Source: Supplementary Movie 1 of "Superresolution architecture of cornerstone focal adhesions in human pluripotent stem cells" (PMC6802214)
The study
The authors use live-cell and superresolution microscopy to examine the focal adhesions (FA), which link cells to the matrix, in colonies of human induced pluripotent stem cells.

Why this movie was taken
It is part of the basic description of the adhesions in an untreated colony. HEL24.3 cells with endogenously GFP-tagged paxillin, a focal adhesion protein, were plated on vitronectin-coated glass for 15-18 h and imaged by spinning disk confocal, one frame per minute; the printed clock runs from 0 to 156 min. Top left: paxillin-eGFP (white), whole colony. Top right: mask of the segmented adhesions, green for colony edge, magenta for colony centre. The edge is defined as a 5 µm strip inward from the colony boundary; the centre is the rest. Bottom: the boxed region (ROI) enlarged, paxillin left and mask right. Scale bars 10 µm (top) and 5 µm (bottom).

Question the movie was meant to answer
How do paxillin-positive adhesions at the colony edge and in the colony centre compare in number, size, area covered and lifetime?

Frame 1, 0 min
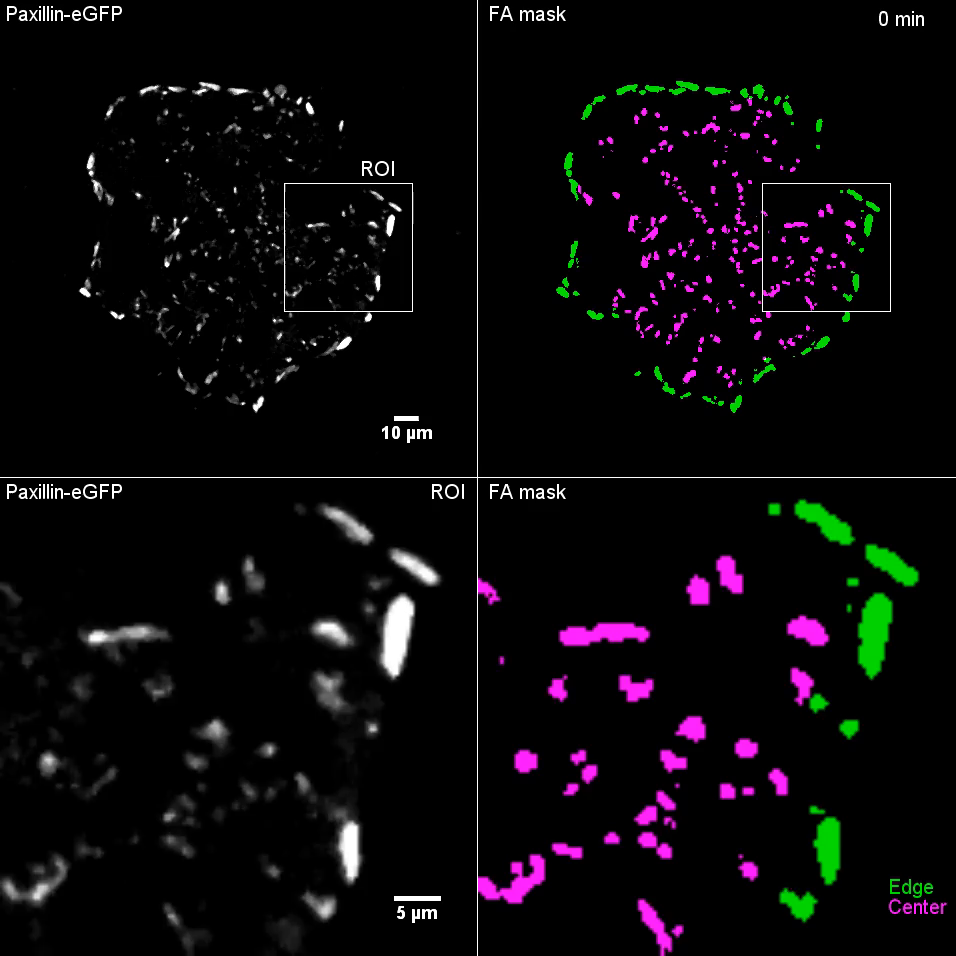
This colony of human pluripotent stem cells, roughly 130 µm across, holds onto vitronectin through integrins, probably mainly αv-class (αvβ3 and αvβ5 are vitronectin's key receptors, PMC8016644). Their cytoplasmic tails recruit talin, vinculin and the scaffold paxillin, linking matrix to actin. In adherent cells generally, adhesions begin small, enlarge when actomyosin pulls on them and disassemble as their components leave. Because paxillin is tagged at its own locus, its signal reports where endogenous paxillin gathers, though not force or integrin activation directly. The movie asks whether adhesions at the colony's free rim and beneath its interior differ in number, size, area covered and lifetime.

The colony is already spread and spatially divided. Rim cells have built elongated, paxillin-rich plaques, the largest in the ROI about 9 µm long, mostly lying along the boundary rather than pointing outward. That fits anchorage to a contractile actin ring linked to focal adhesions, reported around such colonies (PMC11509671, citing earlier work), but actin is not labelled here. Interior cells carry about three times as many adhesions (about 150 against 53), dimmer, about half the rim's mean area, mostly 1.5–4.5 µm long and without a common orientation, although one thin interior adhesion is as long as the rim plaques. Spread over a much larger area, interior adhesions are sparser: the narrow rim holds about twice as many per unit area. The rim is also discontinuous, with adhesion-poor stretches. Whether large rim plaques outlive the small interior ones cannot be judged from one time point.

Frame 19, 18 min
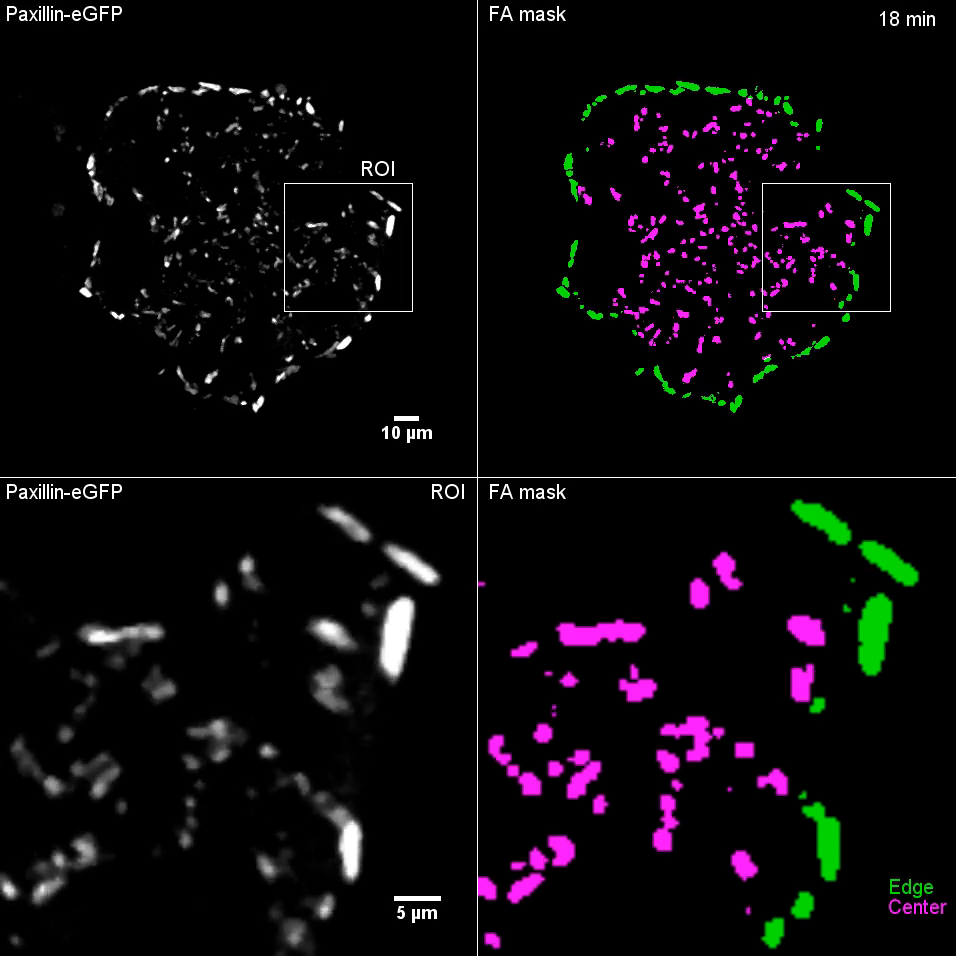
The rim cells keep their large anchors and add a small one, while the interior cells remodel part of theirs. Over 18 min the four large rim plaques in the ROI hold their place, outline and paxillin signal, so the boundary neither advances nor retracts here. Paxillin is known to exchange within seconds to minutes in other cells, so this stability probably reflects balanced binding and loss under steady actomyosin tension, which is not measured. The rim is not static, though: below the lowest plaque a new adhesion gathers paxillin from about 5 min and is still strengthening at 18 min. The lowest plaque also gains a dim paxillin tail toward the interior, perhaps new adhesion assembling along the same actin bundle.

Beneath the interior, cells assemble several small adhesions in the inner part of the ROI, while an elongated one near its bottom shrinks and is gone by about 12 min. Turnover is not simply central: the long thin interior adhesion and several short ones persist, while a small rim spot fades within about 12 min. Adhesion size or maturity may therefore matter as well as position. The dimmest adhesions lie near the mask threshold, so their apparent lifetimes are less certain.

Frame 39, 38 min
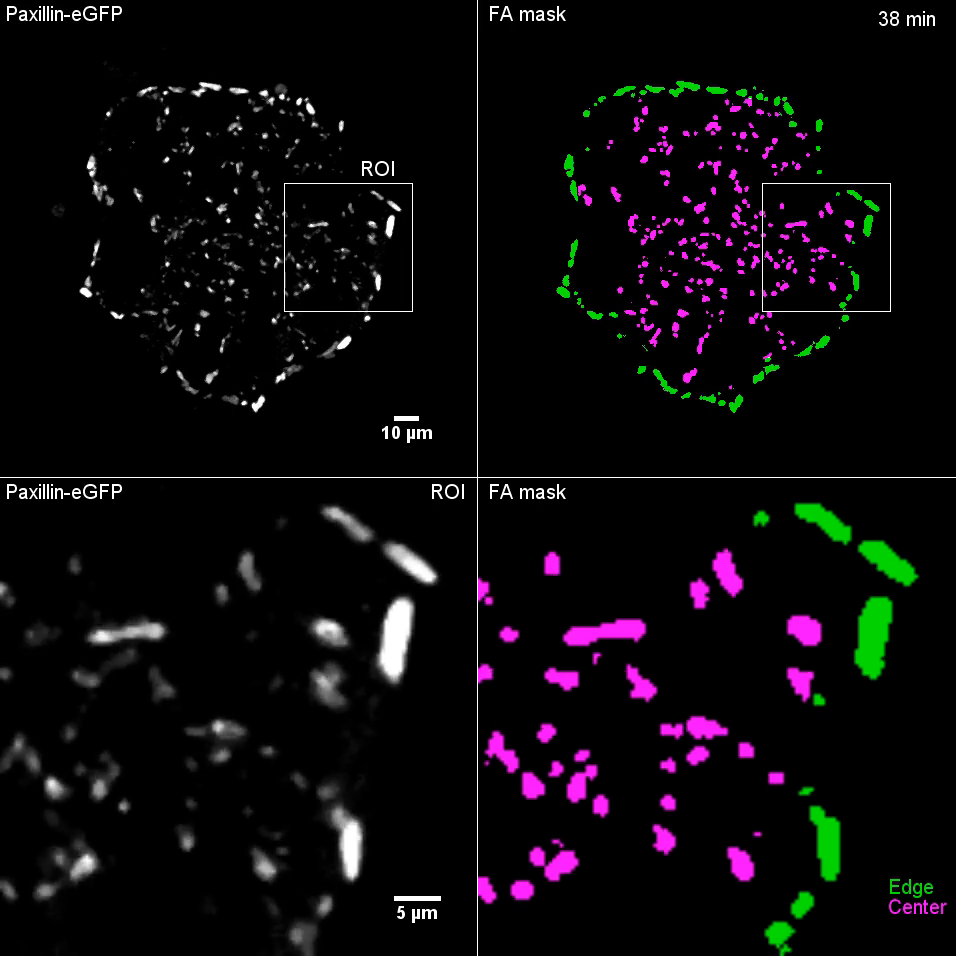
The interior cells keep rebuilding their adhesions piecemeal while the rim anchors hold, now through 38 min. All four large rim plaques in the ROI keep their position and strong paxillin signal. Beneath the interior, a small adhesion assembles at about 25–28 min in a bare patch near the top of the ROI and persists, and another lengthens just below the long thin adhesion. Meanwhile, a branched cluster sheds its lower branch as a separate adhesion by about 30 min, while its upper part repeatedly breaks and rejoins close to the detection threshold, so little paxillin area is lost there. Part of a short chain below it does disappear by about 35 min. Assembly thus roughly offsets loss, probably because local tension and scaffold binding vary from site to site.

Outside the ROI, rim cells begin to fill an adhesion-poor stretch of the lower margin, on the flank away from the ROI, where one boundary adhesion brightens from about 24 min and another appears at about 36 min.

The long thin adhesion and the oval one beside the largest rim plaque both survive, so size or maturity still seems to matter within the centre. The paxillin tail of the lowest rim plaque has dimmed and fragmented, weakening my suggestion that it was growing into a stable extension.

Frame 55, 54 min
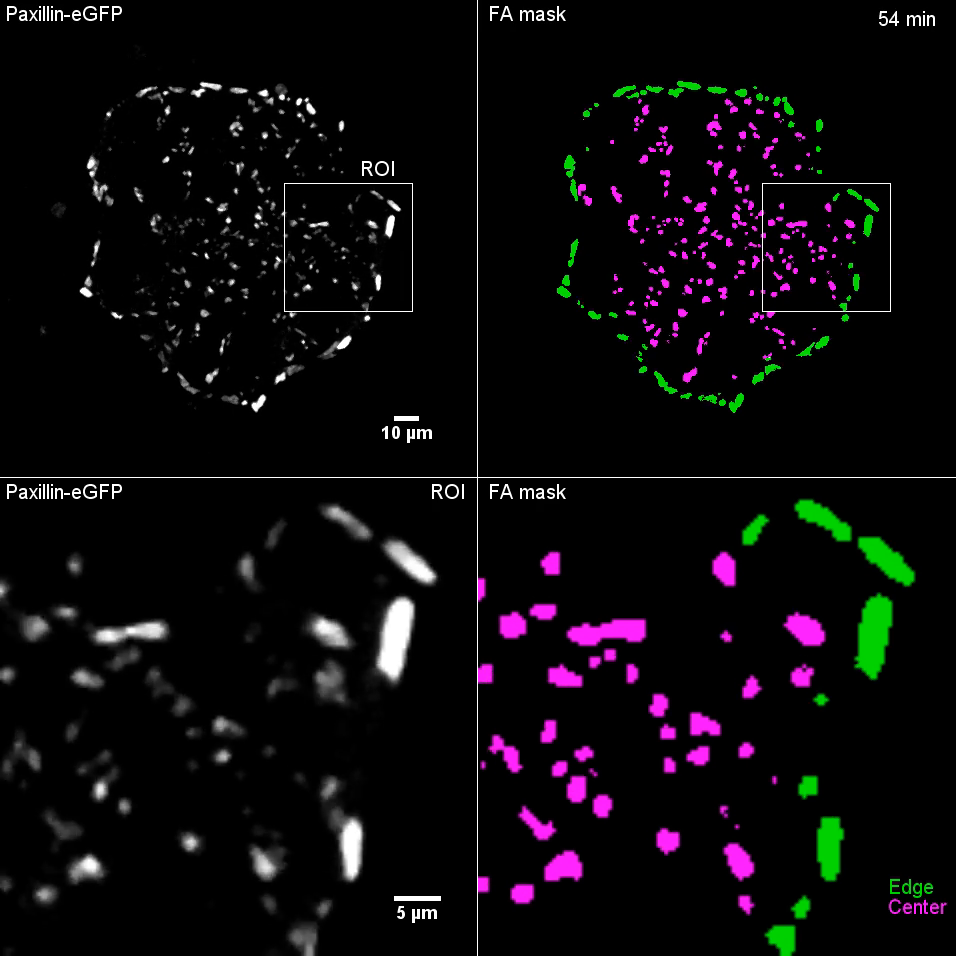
The interior cells keep replacing adhesions under a stable set of rim anchors, while the rim builds as well. Next to the uppermost large plaque, a rim cell enlarges a small paxillin spot from about 40 min into an adhesion nearly 4 µm long. It lies at roughly a right angle to that plaque rather than in line with it, so it probably serves a different actin bundle, although actin is not labelled. On the colony's lower flank away from the ROI, rim cells go on lining a formerly adhesion-poor stretch with new adhesions, and the rim adhesion area there is about four times its starting value by 54 min. The lowest ROI plaque loses its inner tail, leaving a separate paxillin spot at the tail's far end.

Turnover beneath the interior can be fast. A fairly bright adhesion near the inner, lower part of the ROI, about 3 µm long, falls below detection shortly after 41 min. A dimmer, elongated one then assembles a few micrometres away and lengthens through 54 min. The separation suggests new assembly rather than sliding. This loss weakens my idea that size or brightness alone protects interior adhesions. The long thin and oval ones still persist, so local actin linkage or tension may matter too, though neither is visible here.

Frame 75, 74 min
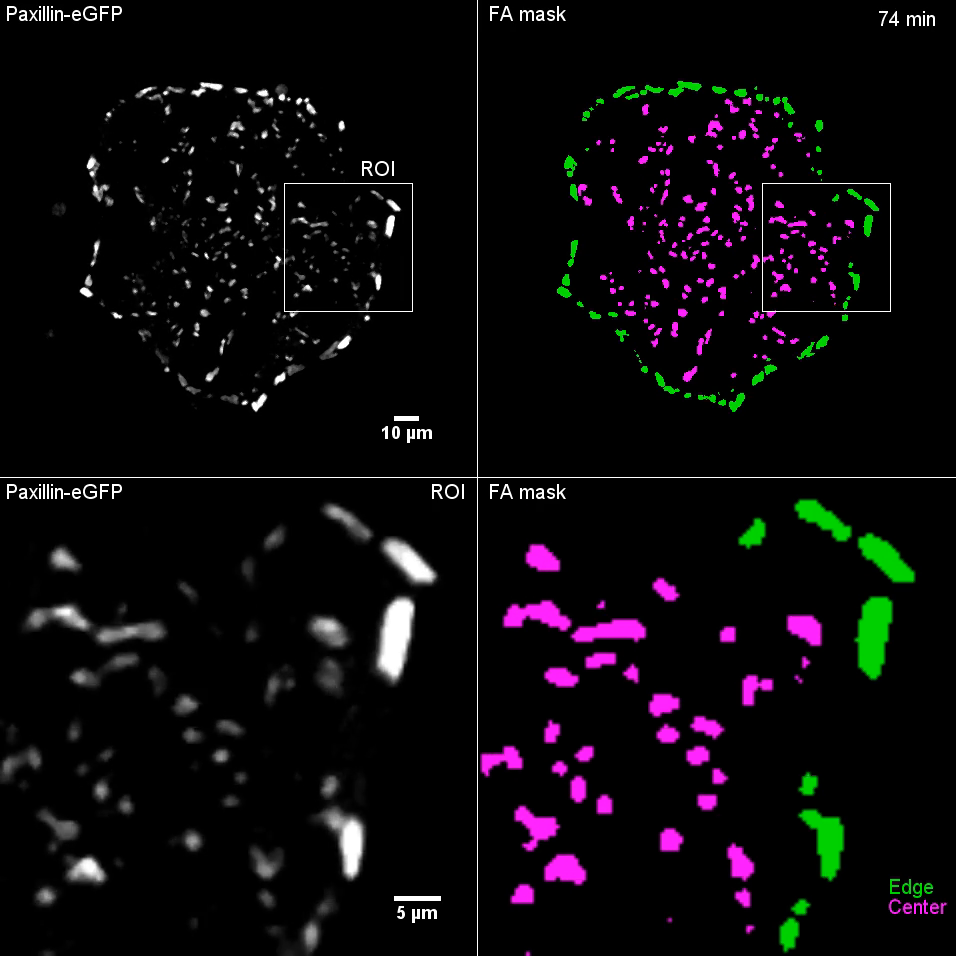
Interior cells are now consolidating some adhesions while dismantling others, so position within the colony does not dictate a single fate. Next to the long thin adhesion, a short one lengthens from about 61 min and meets its neighbour by 74 min, forming a curved paxillin band 7–8 µm long. Specks just below become a small elongated adhesion, and a new spot assembles farther toward the rim from about 67 min. Probably, local integrin clustering and actin pull favour growth at these sites.

Loss elsewhere is gradual: an adhesion near the top of the ROI fades below detection by 74 min. The patch beneath the oval one loses nearly half its paxillin signal, so only specks remain above the detection threshold although diffuse, dim paxillin is still there. The long thin adhesion loses little length but dims by about a quarter while neighbours brighten, suggesting local net paxillin loss rather than bleaching.

All four large rim plaques persist, and the lowest rebuilds a short inward side arm by about 64 min, so its main body outlasts a labile flank.

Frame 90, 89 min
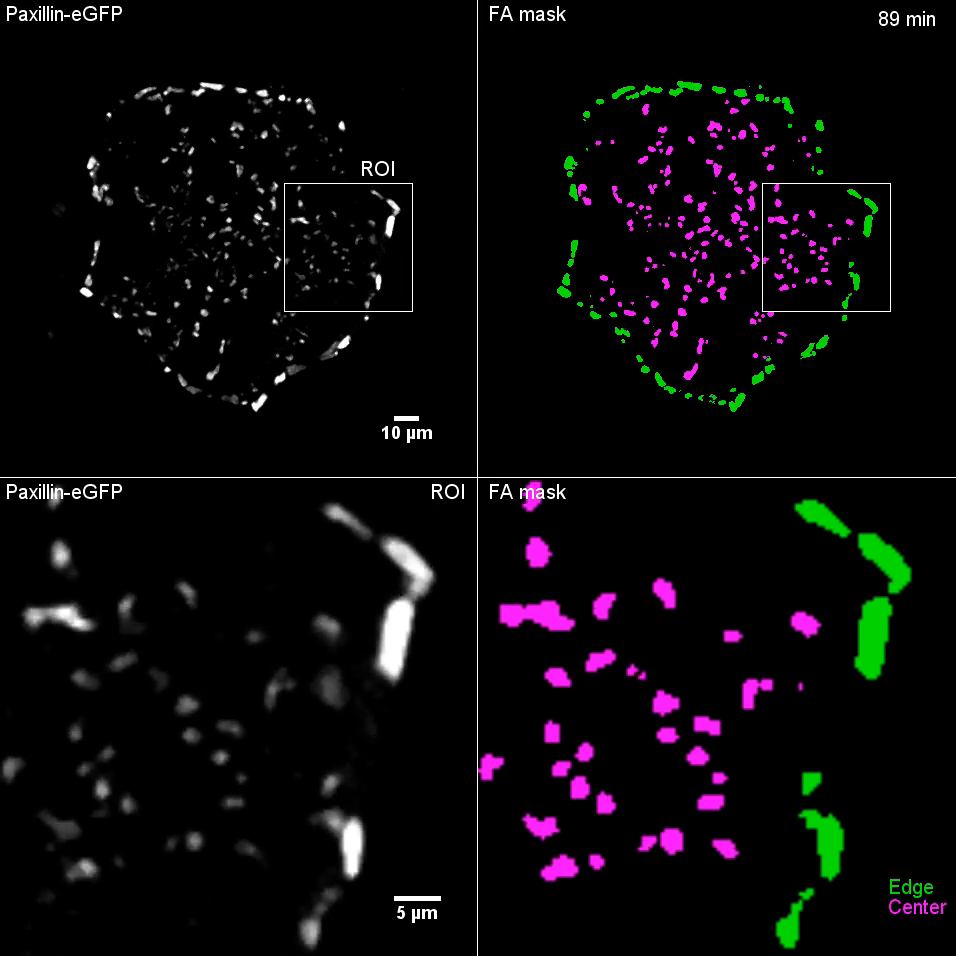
Interior cells now dismantle the long thin adhesion, one of the centre's most persistent since the start. It shortens and dims from about 76 min and is gone by about 86 min, so its earlier dimming probably marked the start of net paxillin loss. Length and long survival therefore do not guarantee persistence. Its curved neighbour stays bright, and just above, a speck grows into a short adhesion lying across the old one's axis. Local actin pull may have been redirected, though bundles are not visible. Another interior adhesion assembles at the top of the ROI by about 79 min, while the oval one shrinks and the bright lower one dims.

The four large rim plaques persist. The one above the largest extends around the boundary's corner by 89 min, nearly reaching its neighbour, perhaps reinforcing a continuous edge anchor. In contrast, the rim adhesion that had assembled beside the uppermost plaque at about 40 min falls below detection at about 78 min. It lasted less than 40 min at the boundary, so edge position alone is not protective.

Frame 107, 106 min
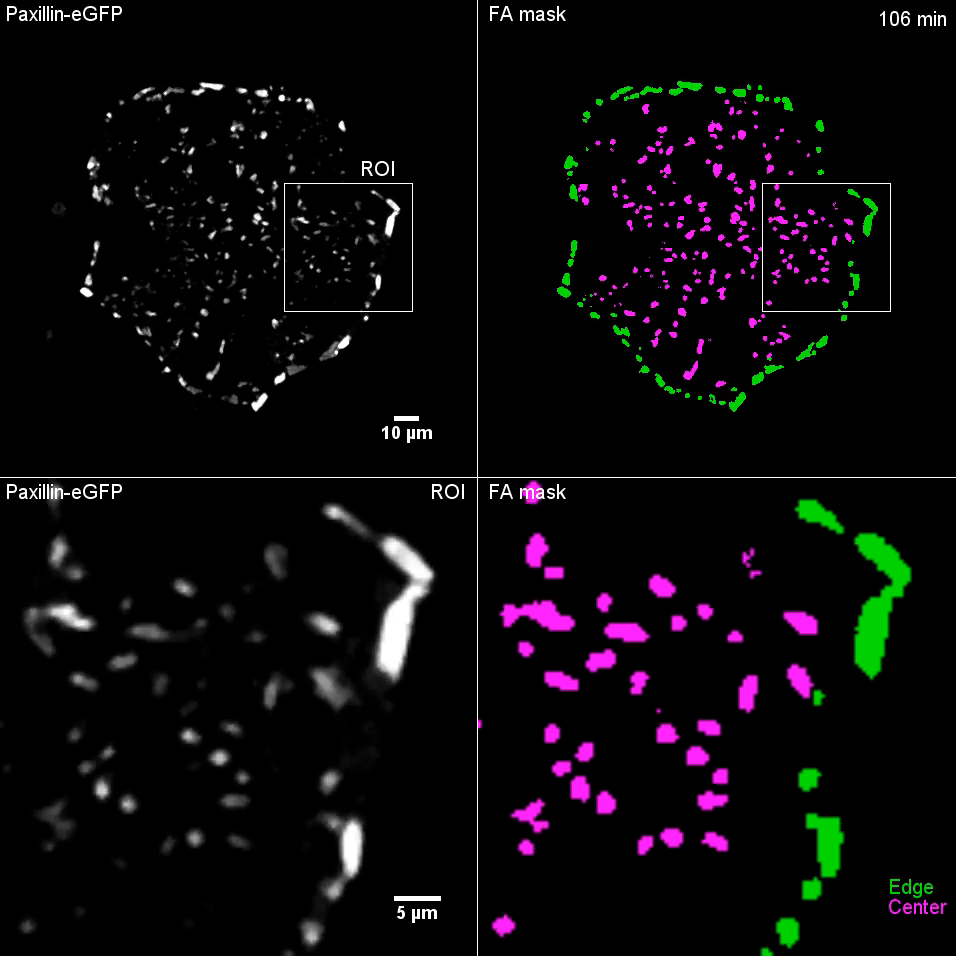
The rim cells join two of their anchors while interior cells go on exchanging small adhesions. Paxillin fills the gap between the largest plaque and the one rounding the boundary's corner above it, leaving a continuous bent band from about 94 min. This supports edge reinforcement by merger. Because the two plaques meet at a marked angle, two edge actin bundles probably converge at this corner, with new integrin clusters and scaffold filling the point between them.

Near where the long thin adhesion was lost, a new elongated one appears around 98–100 min and reaches nearly 5 µm. Meanwhile the short crosswise adhesion shrinks to a spot, which weakens my idea of a lasting redirection of pull. The oval adhesion regains signal, and the diffuse paxillin beneath it concentrates enough to be segmented stably from about 98 min, so decline can reverse.

Elsewhere, the bright adhesion at the ROI's inner, lower part, already dimming, is gone by about 96 min. Another on its inner border fades by 103, and a mid-interior one dims away. Local loss and assembly stay roughly matched.

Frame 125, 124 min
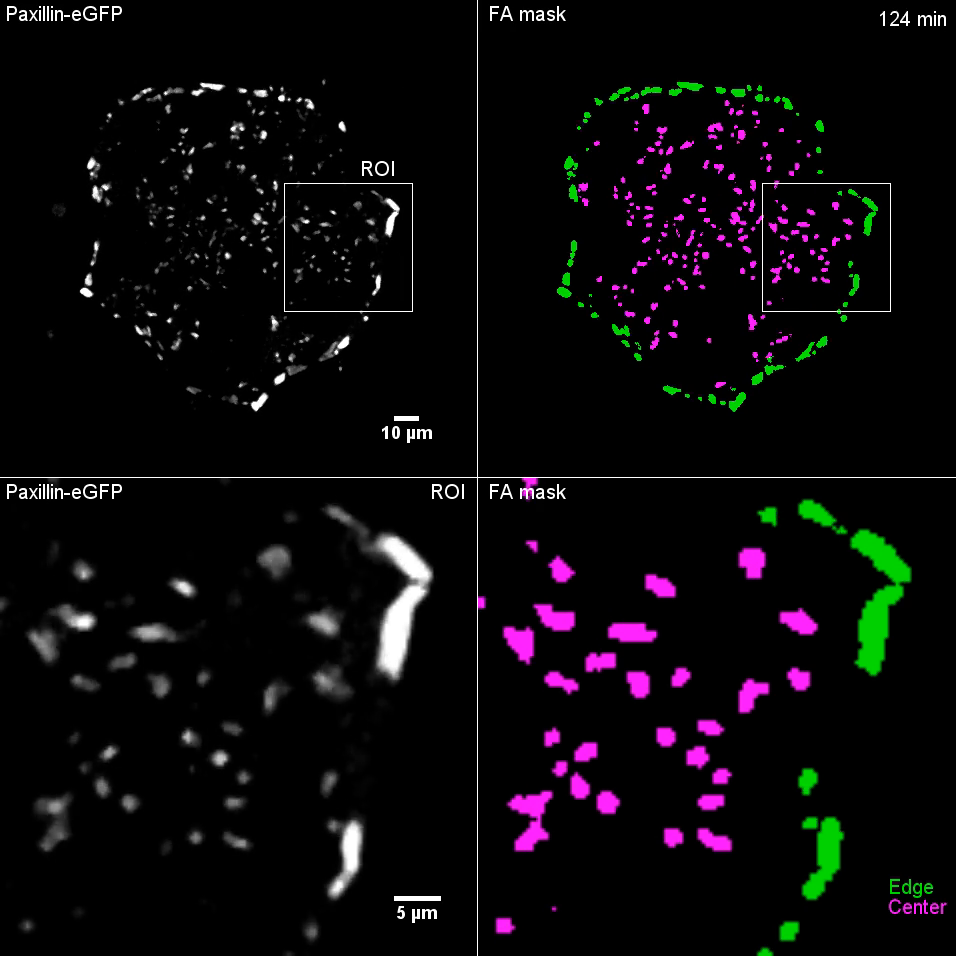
The colony now dismantles adhesions across a patch of its lower part, beyond the ROI, affecting the interior first and then the rim. The long, bright interior adhesion near the bottom border starts to fade at about 110 min and is gone by about 114 min, along with several neighbours. A few minutes later, between about 117 and 120 min, adjacent rim adhesions are lost and a gap opens in the boundary, while rim adhesions on both sides of it remain. The lost ones include an adhesion added there earlier in the movie. Such grouped loss suggests a single cell releasing the matrix, perhaps by relaxing, moving or rounding for division; adhesion disassembly does precede margin retraction at mitotic entry (PMC9106588), but cell outlines are not visible here.

In the ROI, a rim cell extends its lowest large plaque by joining it to the spot below by about 110 min, a second case of edge merger. The corner merger has thinned at its joint from nearly 2 µm to under 0.5 µm, so it may not be permanent, and the slim rim adhesion above dims.

Interior cells trade adhesions locally: the curved band splits as its inner part thickens, an adhesion near the top fades while its neighbour strengthens, and mid-interior specks vanish.

